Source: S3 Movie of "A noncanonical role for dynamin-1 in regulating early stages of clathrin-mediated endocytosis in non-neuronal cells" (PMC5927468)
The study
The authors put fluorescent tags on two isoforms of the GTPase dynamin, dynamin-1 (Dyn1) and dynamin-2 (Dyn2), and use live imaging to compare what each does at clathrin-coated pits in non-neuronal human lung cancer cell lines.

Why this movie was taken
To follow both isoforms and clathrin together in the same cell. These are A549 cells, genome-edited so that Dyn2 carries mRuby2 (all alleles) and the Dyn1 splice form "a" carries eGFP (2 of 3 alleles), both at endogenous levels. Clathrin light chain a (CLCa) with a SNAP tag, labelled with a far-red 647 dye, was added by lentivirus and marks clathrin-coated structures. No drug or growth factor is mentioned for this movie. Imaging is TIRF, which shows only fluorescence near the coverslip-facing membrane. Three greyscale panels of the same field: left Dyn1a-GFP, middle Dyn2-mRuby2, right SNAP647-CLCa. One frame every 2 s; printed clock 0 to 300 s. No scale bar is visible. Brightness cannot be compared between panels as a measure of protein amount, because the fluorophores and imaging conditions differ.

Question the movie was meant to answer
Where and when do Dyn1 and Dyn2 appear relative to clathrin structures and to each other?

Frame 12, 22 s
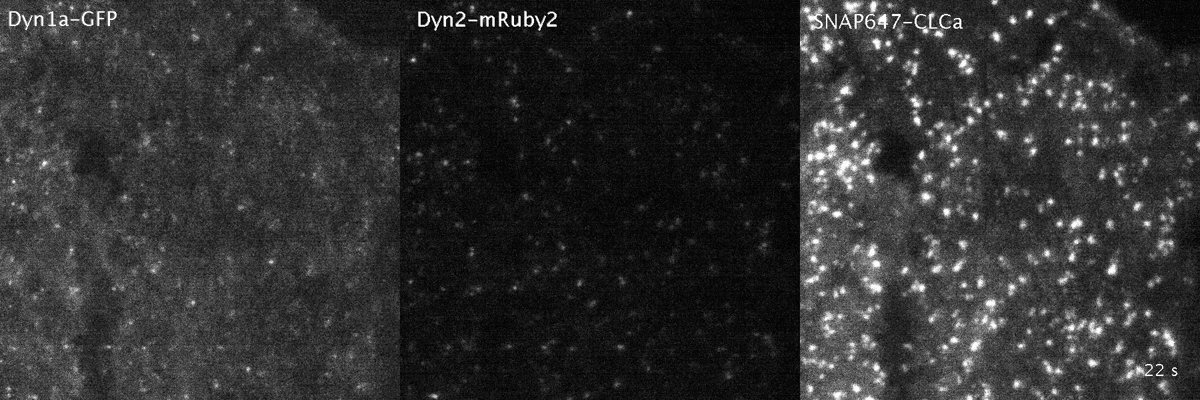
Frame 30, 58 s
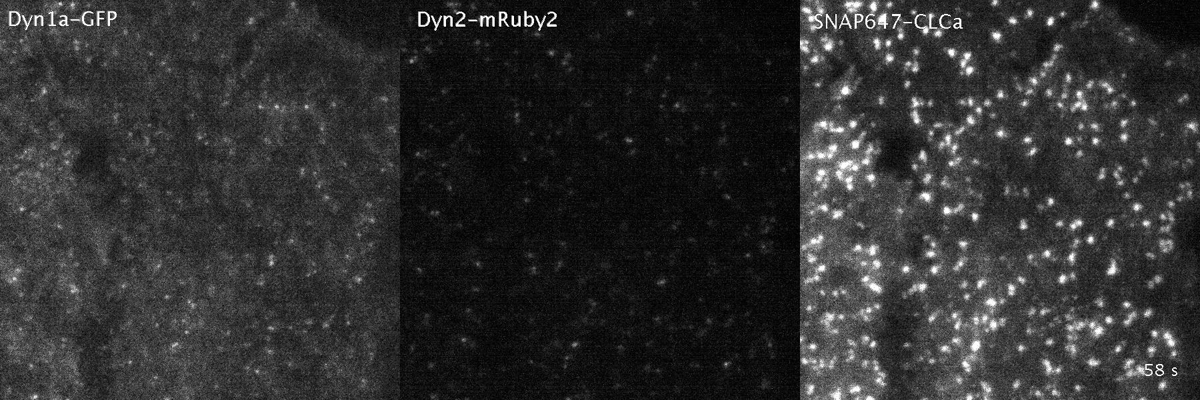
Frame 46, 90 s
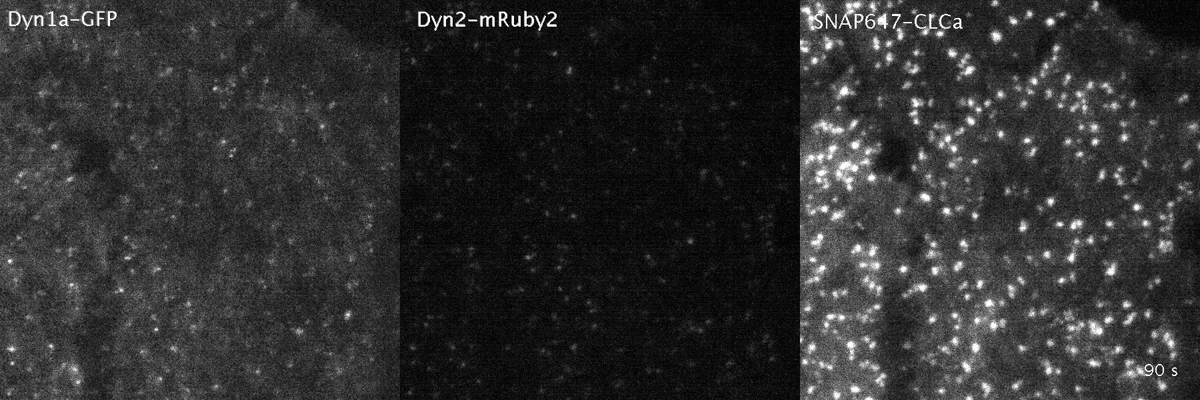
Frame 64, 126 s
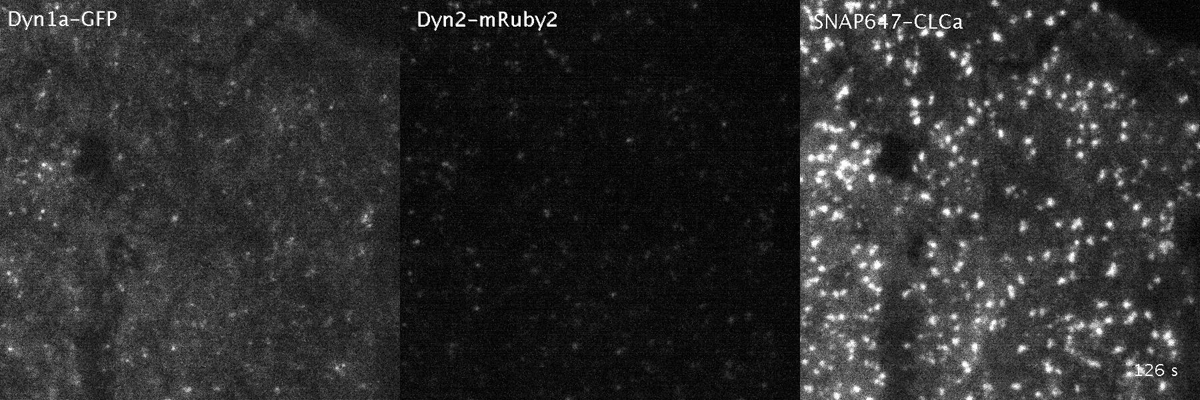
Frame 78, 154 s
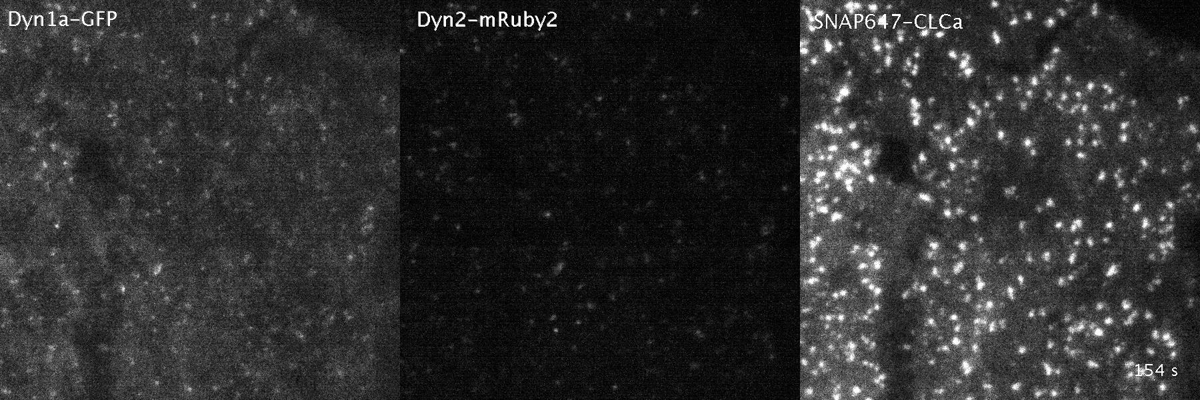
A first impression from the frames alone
One standing coat hosts repeated bouts of both dynamins for the whole movie, and its Dyn1a signal ends up broad. Seen: Dyn1a returns to the same point in many sampled frames (about 16-50, 76-84, 180-214 and 230-290 s), while CLCa stays bright by the notes' traces. The weaker signal at 76-84 s and 230-248 s suggests more visits than the three bouts in the summary. By about 264-290 s the Dyn1a spot looks wider than most single spots. Known: persistent clathrin structures can support several budding events, and dynamin can flicker on coats without scission. Inference: this may be a plaque or a cluster of unresolved pits firing in turn, with several necks loaded at once late on. The movie cannot tell productive from failed visits.

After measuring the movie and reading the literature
Long-lasting clathrin patch revisited by both dynamins
A clathrin patch that persists for the whole five-minute movie brightens again and again with both forms of dynamin, at shifting points within the patch, as nearly all long-lived patches in this one cell do.

What cannot be tested comes first: there is no cargo, scission or ultrastructure readout, so whether this patch buds, has necks, or is a plaque rather than packed pits stays open. Its clathrin core is clipped by the display, and it shows no clathrin fall after the one Dyn2 peak that could be tested.

What is seen: the coat stands for all 151 frames and both dynamins keep rising on it. Against clathrin-free points in the same cell, Dyn1a is above background in 98% of frames and Dyn2 in 97%. On that standing signal a strict rule finds four Dyn1a and nine Dyn2 peaks; most control points have none. A proposed Dyn1a visit at 230-248 s does not pass.

The bouts do not share one centre. After correcting drift and channel offsets, the Dyn1a centre moves about 5.5 px, roughly 0.33 um if pixels are native, against a fit error of 0.2-0.9 px. Dyn2 makes similar moves (r=0.82 and 0.70; best shifted control 0.69 and 0.66) while the clathrin centre hardly moves. Using alternate frames for the two colours, the match remains (r=0.90).

The late broad Dyn1a signal is real (sigma 3.4-3.8 px against 1.9 for one spot) but not an end state: it was similarly broad early and compact near 190 s. I infer that breadth follows how many sub-sites are occupied.

The coat is typical of this one cell. At least three bouts of each isoform occur on 186 of 194 persistent coats, and joint movement exceeds the null on 188 of 194, or 180 after removing the largest bleed-through the data allow, about 0.1. With 0.3 removed only 80 would pass, so a single-label control would still help. Clathrin falls after Dyn2 peaks in 131 of 172 coats, against 83 at random times. In S1, 233 of 234 coats show Dyn2 bouts; in S2, where Dyn1 is scarce, 6 of 15 show one or two Dyn1a bouts.

The source paper mentions fluctuating Dyn1 and Dyn2 and shows kymographs with whole-movie clathrin lines, but plots lifetime cohorts to about 120 s. Repeated scission from one persistent coat with continuing dynamin flicker was shown directly with a cargo assay, and plaques as sites of pit formation by super-resolution. The finding is ordinary. What is left as new is small: two endogenous isoforms stepping together between sub-sites.

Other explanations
1. Unresolved cluster of separate short-lived pits in one area (about 45%; overlaps the main reading, which does not separate it from a plaque). For: stepping foci, changing outline. Against: CLCa centre steady (SD 0.4 px), never drops out; but clipping hides individual rises and falls.

2. Non-productive dynamin flicker on one coat (about 20% as the whole explanation at this coat). For: dynamin almost always above background; no CLCa fall after the 162 s peak; flicker before and between scissions is published. Against: compact bright foci at different positions; CLCa falls after Dyn2 peaks in 131 of 172 coats.

3. Noise, drift, chromatic shift or focus (under 3%). Against: clathrin-free controls, registration, simulated fixed spots, and joint movement that survives removal of CLCa movement (partial r 0.83) and odd/even frame splitting (r 0.90).

4. Green-to-red bleed-through explaining the joint movement (about 5%). No single-label A549 control exists among the movies. Bound: over 450 of the brightest Dyn1a foci the Dyn2/Dyn1a ratio has 5th and 10th percentiles of 0.11 and 0.13, so bleed is about 0.1 at most; with 0.1 removed 180 of 194 coats still pass. At 0.3 only 80 of 194 would, but the bound argues against that.

5. One growing neck or tubule causing late breadth (under 10%). Against: equal breadth early, and two foci at 16-22 s.

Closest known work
Nearest: PMC3323523 (Taylor 2012, opened). Single persistent coats in 3T3 cells hosted one, two or three scissions, with Dyn1-mCherry flicker continuing after non-terminal ones. Same: repeated dynamin recruitment on a standing coat. Differs: scission assay, overexpressed, one isoform. Left as new: two endogenous isoforms stepping together between sub-sites.

PMC3062526 (Taylor 2011, opened): about half of scissions leave the coat; Dyn2 kinetics very similar to Dyn1. Differs: isoforms imaged separately, overexpressed.

PMC5511353 (Leyton-Puig 2017, opened): plaques are hubs where pits form; dynamin 2 sits on plaques. Differs: fixed super-resolution for dynamin.

PMC2731173 (Saffarian 2009, opened): Dyn2 on plaques, most prominently just before uncoating. Differs: mainly a terminal event.

PMC2409078 (PC12 cells, opened): near-identical Dyn1 and Dyn2 dynamics, some multiple flashes. Differs: internalization events selected.

PMC9576739: seen in search only, not opened.

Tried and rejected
Late breadth as a special end state: rejected, early windows are similarly broad. A single shared centre for all bouts: rejected, stepping exceeds fit error. The coat as exceptional: rejected; 186 of 194 coats have at least 3 bouts of each, and its dynamin centre spread is at the 54th-70th percentile. Extra Dyn1a visit at 230-248 s: not confirmed. One- versus two-spot BIC: not used, simulated single spots also favoured two. CLCa fall after each bout at this coat: not found, CLCa rose 18.7 after the 162 s Dyn2 peak, with clipping. Red-green bleed-through as cause: bounded at about 0.1, insufficient.

